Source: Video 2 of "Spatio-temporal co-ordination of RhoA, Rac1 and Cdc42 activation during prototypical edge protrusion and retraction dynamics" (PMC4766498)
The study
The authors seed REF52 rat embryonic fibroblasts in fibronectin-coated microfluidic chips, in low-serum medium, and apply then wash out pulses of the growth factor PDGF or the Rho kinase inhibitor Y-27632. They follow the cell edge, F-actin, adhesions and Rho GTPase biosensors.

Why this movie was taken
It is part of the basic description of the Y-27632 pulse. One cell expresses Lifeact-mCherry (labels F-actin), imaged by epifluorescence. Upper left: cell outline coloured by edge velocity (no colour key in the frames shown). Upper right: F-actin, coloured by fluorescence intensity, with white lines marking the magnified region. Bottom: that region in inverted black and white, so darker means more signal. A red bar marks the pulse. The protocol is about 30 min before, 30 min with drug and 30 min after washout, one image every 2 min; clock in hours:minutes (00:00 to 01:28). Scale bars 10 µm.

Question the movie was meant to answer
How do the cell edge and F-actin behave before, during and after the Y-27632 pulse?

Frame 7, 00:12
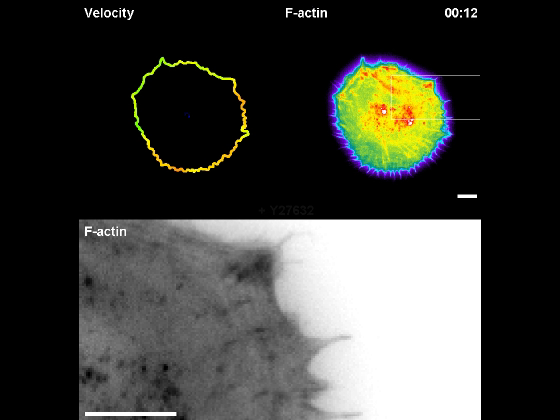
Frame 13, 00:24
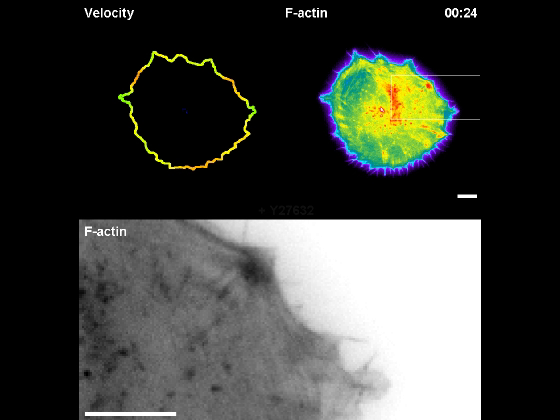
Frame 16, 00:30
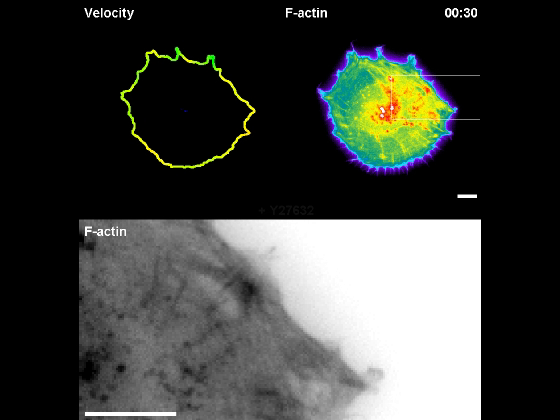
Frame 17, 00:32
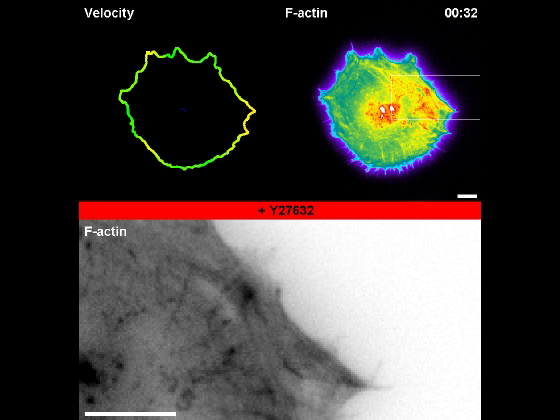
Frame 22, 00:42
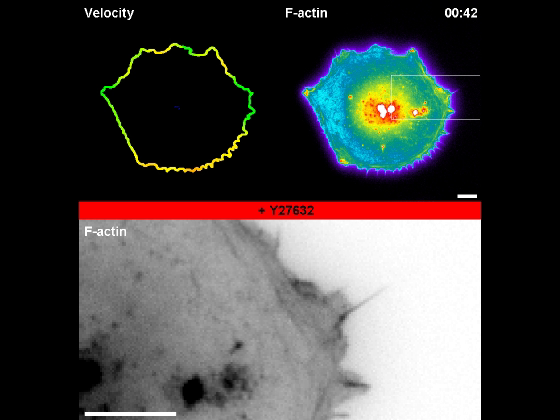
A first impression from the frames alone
Interior Lifeact clumps condense and then scatter into clouds of puncta, with and without drug. Seen: a compact central clump at 00:06 is followed at 00:08 by a broad field of small puncta in the same area. During drug, two compact spots at 00:38 sit side by side in the magnified region. One stays compact, while its neighbour becomes irregular at 00:40, a puncta cloud at 00:42 and a wider scatter at 00:44. The notes call these clumps fluctuating, but the repeated order from compact to scattered looks like a process lasting a few minutes. Established: actin can assemble transiently on mitochondria, endosomes and macropinosomes, and mCherry resists acid and can build up in lysosomes. Inference: these may be actin bursts on organelles, or labelled endolysosomes that cluster and disperse, in which case the signal is not F-actin. The study background mentions neither.

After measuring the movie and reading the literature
Interior actin clumps pulse, scatter and re-form
Inside one fibroblast, bright actin-probe clumps a few micrometres wide swell, break into clouds of dots and become compact again over minutes, a pulsing rather than a one-way process, and one that resembles, without proving, known bursts of actin on organelles.

What organelle these clumps sit on, and whether they are F-actin at all, cannot be tested from these movies. What can be said is how the signal behaves, mostly in one cell.

Deep inside this fibroblast are bright Lifeact-mCherry clumps, away from the edge the study was about. One clump during the Y-27632 pulse behaves as the first reader said: compact at 00:38-00:40, a ragged ring-like cloud at 00:42, a wide scatter at 00:44. Its summed signal is 86 and then 84 while its radius grows from 1.40 to 1.63 µm; the signal then falls to 45 and 34. Clipping makes the dense values lower bounds. This is one resolved event.

The claimed direction fails. A faint cloud came before the compact spots, and a compact clump was back near the same place at 00:50-00:56. Across 31 compact clump-frames in this cell, 10 turned ragged or split in the next frame and 10 had been ragged or split in the frame before. The neighbour said to stay compact varies from about 5 to 12 µm2. Pulsing is the better word. Before drug, a compact spot, a puncta field and a new compact clump follow each other, but one is not shown to give rise to the next.

Two measurements tell against a simple local process. The neighbouring clumps rise and fall partly together (r = 0.53; 0.69 for changes), and the right one anticorrelates with edge sharpness. Fine-texture contrast and the central clump do not follow, so focus is a weak but live rival.

Interior foci appear in 5 of 5 other movies opened, but a resolved scatter event in none and a suggestive one in two. In S8 they are largest in drug and almost gone within about 8 min of washout, yet they began before the drug bar. In S10 they outlast washout, and the PDGF + Y-27632 cell in Fig. S2 shows almost none. A drug effect is not established.

The nearest known work is actin cycling on mitochondria in HeLa and COS-7 (PMC5056443), similar in timing but moving in larger zones. Dorsal ruffles or macropinocytic cups and labelled endolysosomes remain possible. 

The paper prints the clumps in Figs 1E and 5; I found no comment on them in text, Methods or legends. A real but modest observation, probably of a known kind.

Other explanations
(a) Dorsal ruffles or macropinocytic cups seen from above, about 0.25. For: ring-like cloud at 00:42, haze over the cell centre and ruffling edges under drug in S8. Against: no clear cup resolved. Test that could not be run: the co-imaged dextran channel is not in the movies. 
(b) mCherry-labelled endolysosomes clustering and dispersing, about 0.15. For: round spots; summed signal steady during spreading (86.2 to 83.8). Against: rapid gain and loss (23 to 86, then 7), though clipping and thresholds can hide scattered label. 
(c) Focus change, about 0.08. For: the two neighbours co-vary (r = 0.53) and the right clump anticorrelates with edge gradient. Against: fine-texture contrast and the central clump do not follow; laser autofocus was used. 
(d) Display scaling or stress-fibre loss raising contrast: real (background from about 90 to about 135) but cannot turn one clump ragged at 00:42 while its neighbour stays dense.

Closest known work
Nearest, opened: PMC5056443: actin cycling on and off mitochondrial subpopulations in HeLa and COS-7, in 86.8% of 114 cells, confirmed with GFP-actin and F-tractin, steps of 3.7 min. Same: minute-scale appearance and loss of interior Lifeact signal without drug. Different: marked mitochondria, moving zones. Left as new: only that unidentified, smaller, denser clumps in REF52 cells pulse, scatter and re-form. 
PMC11076292, opened: FMNL1- and Arp2/3-dependent wave, clouds and comet tails, maximum area 158 µm2. No ROCK-inhibitor passage was returned from either. 
Abstract only: PMC11245118 (INF2 actin at ER-organelle contacts), PMC6314544 (JMY comet tails after starvation). Searches for Y-27632-linked cytoplasmic actin foci found no match.

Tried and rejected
One-way compact-to-scatter order: rejected, 10/31 forward against 10/31 backward. My earlier statement that neighbouring clumps change out of step: withdrawn, r = 0.53 to 0.69. Circulating wave: no steady rotation. Drug-only effect: rejected, clouds precede the pulse in S1, S3, S8 and S10. Blob fraction in S4 and S10: contaminated by fibres and ruffles; for the record S10 was highest at about 01:04, after washout, and S4 was highest before drug. Checks gave no result. VASP and GTPase signal at clump sites were not tested.

